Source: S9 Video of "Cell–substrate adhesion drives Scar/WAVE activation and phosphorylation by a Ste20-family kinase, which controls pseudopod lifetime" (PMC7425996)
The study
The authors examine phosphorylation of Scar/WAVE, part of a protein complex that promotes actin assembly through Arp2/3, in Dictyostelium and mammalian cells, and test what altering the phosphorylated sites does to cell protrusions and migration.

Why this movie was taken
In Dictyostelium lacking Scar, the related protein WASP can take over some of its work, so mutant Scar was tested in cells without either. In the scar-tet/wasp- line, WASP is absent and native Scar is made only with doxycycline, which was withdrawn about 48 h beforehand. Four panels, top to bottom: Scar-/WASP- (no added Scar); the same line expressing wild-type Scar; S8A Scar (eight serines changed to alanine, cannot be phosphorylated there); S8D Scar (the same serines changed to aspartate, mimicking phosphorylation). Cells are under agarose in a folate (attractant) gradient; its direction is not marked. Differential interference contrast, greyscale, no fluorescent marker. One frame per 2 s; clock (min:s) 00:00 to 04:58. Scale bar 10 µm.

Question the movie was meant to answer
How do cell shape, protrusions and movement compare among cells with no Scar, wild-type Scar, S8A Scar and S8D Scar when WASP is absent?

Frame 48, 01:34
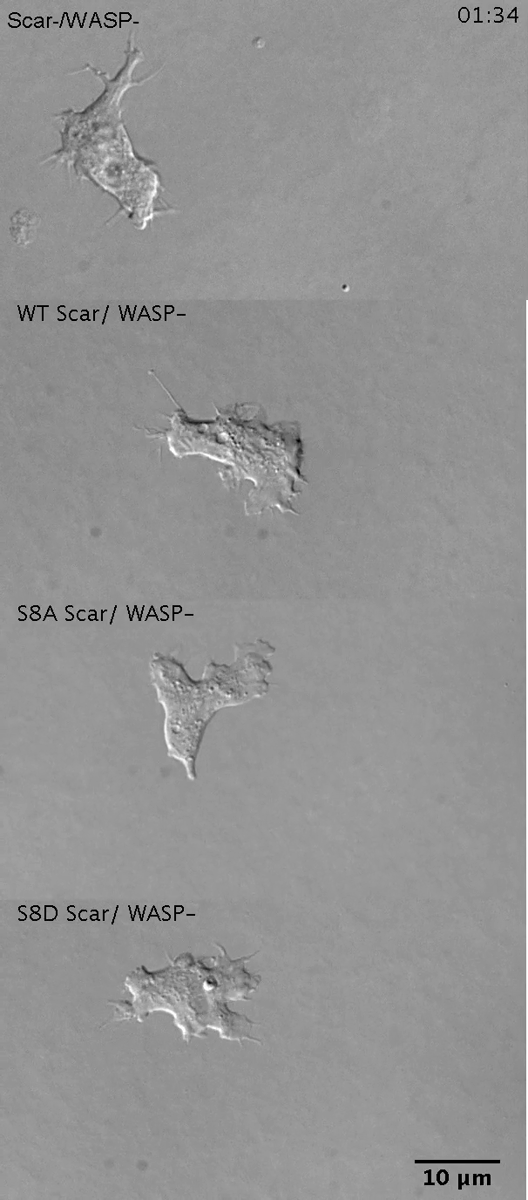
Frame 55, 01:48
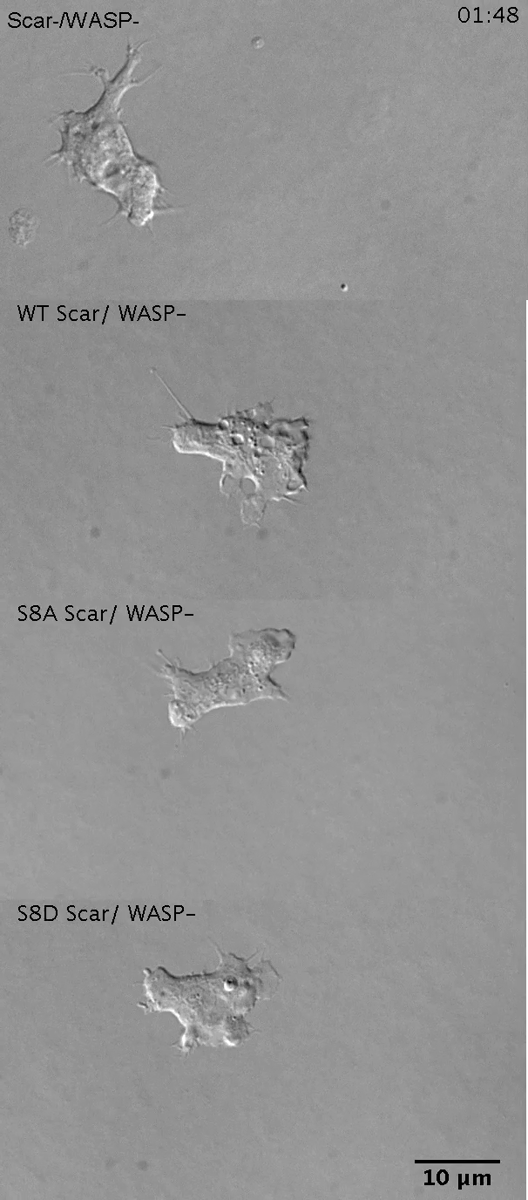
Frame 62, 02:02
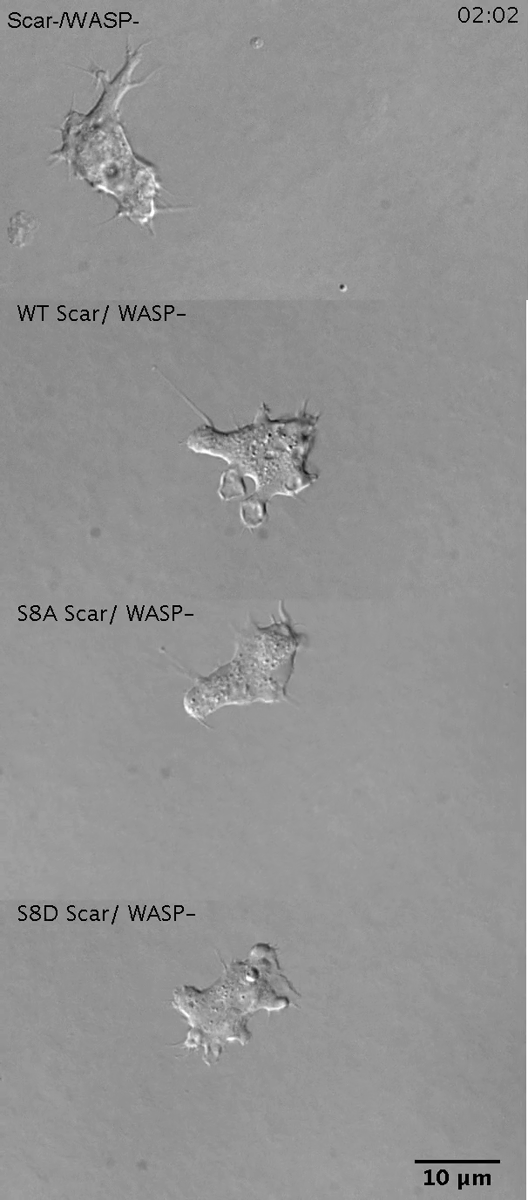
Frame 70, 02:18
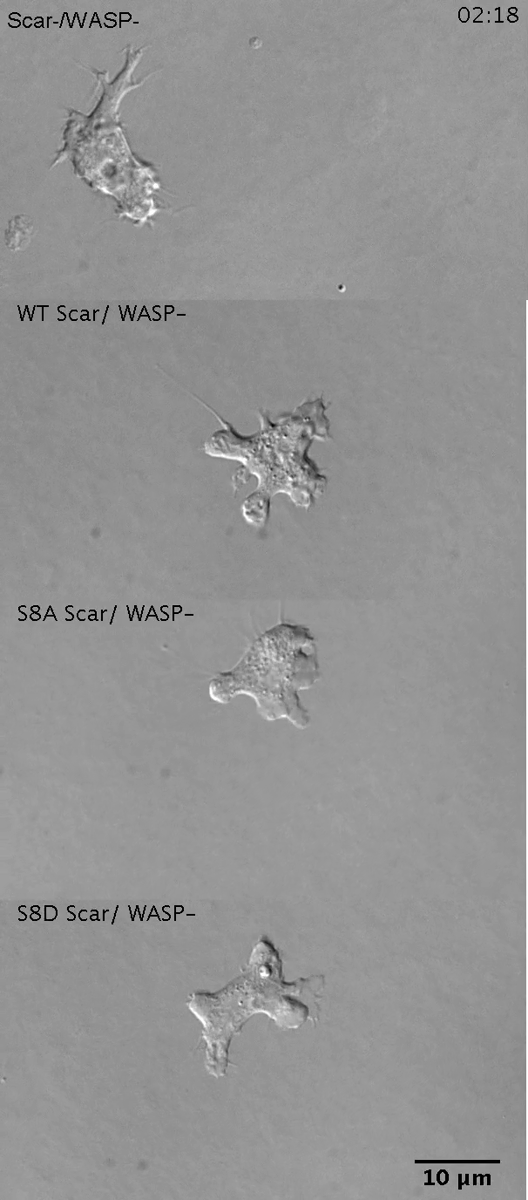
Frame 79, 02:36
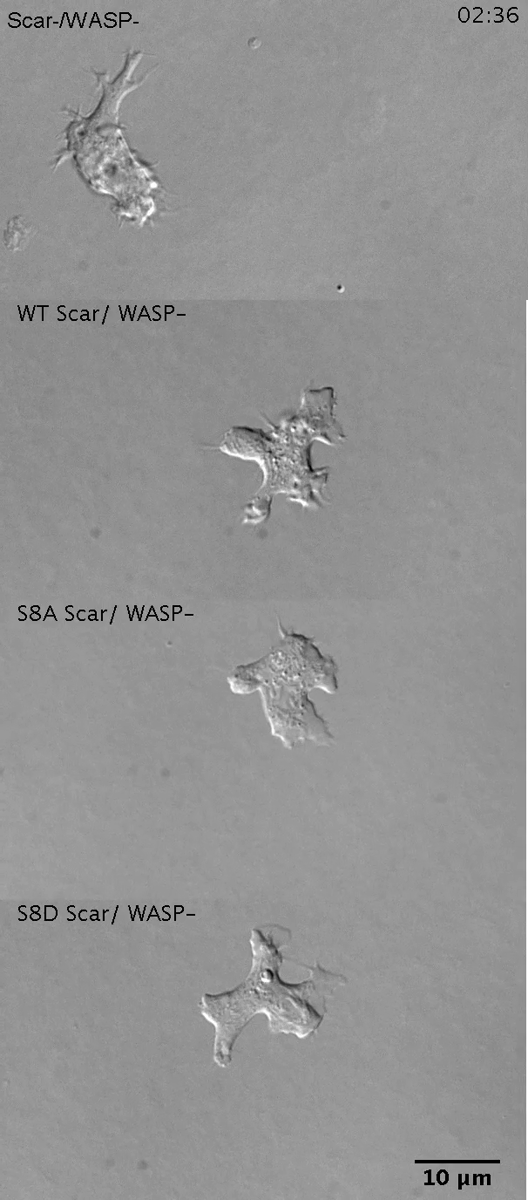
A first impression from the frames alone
One planted flap stays at almost the same substrate site for over a minute, turns from flank into rear, then regrows as a broad backward sheet. The notes treat the flank flap (01:34-02:02), the pinned lobe (02:18-03:00) and the rear sheet (03:20-03:46) as separate events. In the sheets they lie at or within a few micrometres of one substrate position while the body moves past. The lobe fills with granules, throws out a small side flap around 02:50-03:00, becomes spiky by 03:14, spreads again as a thin granule-poor sheet, then collapses by 03:56-04:04. An old adhesive protrusion may therefore keep local competence (leftover Scar complex, active Rac, or adhesion) and be reused as a rival front. Chance regrowth at the nearest free margin is the main alternative.

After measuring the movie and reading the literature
A stalled side lobe, then a backward sheet
In one crawling amoeba, a small side protrusion stayed parked on the surface for about a minute and a half while the body moved past, and a new thin sheet then grew backward from beside its shrinking remnant; why it grew there was not tested.

What is missing comes first: this movie has no marker for Rac, Scar or adhesion, and the full event was seen in one cell. Whether an old adhesive protrusion keeps a memory of its site is untested.

What is seen: a flap on the flank of the WASP-less cell carrying wild-type Scar becomes a lobe that the body leaves behind. The field drifts, and the dark spots that look like substrate marks are dirt in the optics. With drift removed, the lobe's centroid wanders less than 1 um over frames 56-98 while the cell's centre moves 5.3 um (kymograph). The lobe is pinned and turns from flank into rear because the body passes it.

Two details change the first reading. There were two flaps; the left one was gone by about frame 74 and did not regrow, so one of two was followed by a sheet. And a new spiky ridge grows from the lobe's neck at frames 91-94 before the old tip shrinks; the sheet appears at 99-101 between the two, about 2-3 um from the lobe by eye. It is not simply the old flap regrowing. It advances about 3 um in 20 s and has withdrawn by frame 122. Granules filling the lobe are not shown.

One of four other movies gives a good visual repeat: in S4 an S8D cell's side leg stalls and then spreads a backward sheet. That line has WASP, which counts against WASP loss being required. A sepA- arm in S10 simply retracts. Margin that protruded 20-60 s earlier restarted above chance in 3 of 11 panels, all DIC; one DIC panel fell below chance, and in five of six fluorescence panels naive margin restarted more, though those were not drift-corrected. In one S8 lobe the tagged complex fell during a pause and rose on renewed advance, which points away from retained Scar.

The source paper's Fig 7E ends before this event, and the passages read do not mention it. The nearest paper opened shows WASP-null cells holding Scar/WAVE and active Rac at the rear; a short positional memory tied to SCAR is also published. The most economical inference is an ordinary pseudopod beside an attached, lagging lobe in a poorly polarised cell. A memory held by adhesion for over a minute is possible, at about 8%. Reporters of Rac or Scar with contact imaging, in many cells, would decide it.

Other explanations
1. Local memory at the old site (about 15%). FOR: proximity; in S9 WT, margin quiet for 16 s that protruded 20-60 s earlier re-protrudes with p=0.402 against 0.285 naive (null 0.32-0.36), still 0.376 (null 0.30-0.34) with this event cut out; S9 S8A 0.172 (null 0.12-0.16); S4 S8D 0.185 (null 0.11-0.16). AGAINST: above null in only 3 of 11 panels; S9 S8D below null (0.092; 0.108-0.135); S4 WT at chance (0.104; 0.062-0.105); 0 of 6 fluorescence panels above null, and in 5 of those 6 the naive margin restarted MORE than the old margin (e.g. S8 WT 0.236 v 0.443; S5 S8A 0.174 v 0.557). Those panels were not drift-corrected and S8 WT has a crop jump, so they weaken the idea without refuting it. Also against: 1 of 2 flaps did not regrow; a new ridge came first; ~80 s exceeds the published ~20 s memory, though a side flap at frames 84-92 breaks that interval. Convex or front margin could give the DIC excess.
2. Chance regrowth at a free margin (about 14%). FOR: other margins protrude at the same time. AGAINST: closeness to the lobe, not tested against random positions for this event.
3. Mechanical: flow or re-flattening of a rounded lobe (about 3%). FOR: thick lobe becomes thin sheet. AGAINST: about 3 um advance.
4. Artefact (<1%): drift measured; correction makes the lobe more stationary.

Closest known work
NEAREST: PMC6926487 (opened, passages): wasA- cells accumulate Scar/WAVE, active Rac and F-actin at an enlarged rear. Same: no WASP, Scar present, rear competence. Differs: lasting rear accumulation, not a pinned side lobe then a brief sheet.
PMC7877599 (opened, passages): ~20 s memory of pseudopod position, attributed to SCAR/WAVE and lost in SCAR-SD, plus ~2 min rear suppression. Same: a new pseudopod at an earlier one's place. Differs: alternating front splitting, shorter time. My S8D panels do not settle this: S9 S8D is below its null, S4 S8D above.
PMC3310873 (opened, passages): model in which pseudopod activity makes local cortex more excitable; no adhesion.
PMC7465517 (opened, passages): review of the same memory.
PMC2668753, PMC2920832, PMC7725310 (abstract openings only).
PMC7425996 (source, opened): adhesion raises Scar phosphorylation; no site-reuse test.
LEFT AS NEW: only the description of a flank lobe staying on one substrate site while the body passes, followed by a sheet beside it.

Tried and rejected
Dark spots as substrate marks: fixed in the image, rejected. Unmasked long-lag registration decorrelated; replaced by masked 8-frame steps. First outline mask caught the dirt; remade. Site-reuse test: positive control (0-8 s) exceeded its null in 11 of 11 panels (S5 S8A barely, 0.302 v 0.299), but the 20-60 s effect did so in 3 of 11; points on one margin are not independent and front/rear was not stratified. S4 drift correlation was low (0.27, 0.34). Tagged Scar complex in one S8 WT side lobe: edge/core 1.26-1.44 in frames 29-35, 1.04-1.17 in 36-40 during a pause, 1.22-1.55 in 41-51 on renewed advance: points to loss and re-recruitment, against retained Scar, but one noisy lobe and a ~10 s gap. Correction on checking: the earlier ~4 um sheet advance included a tapering fibre; now about 3 um. Tests the claim needs and that could not be run: Rac/Scar reporter with contact imaging over many cells; restart sites against random margin, front/rear stratified. S2 (active Rac with Scar complex) was not opened and no calls remain.

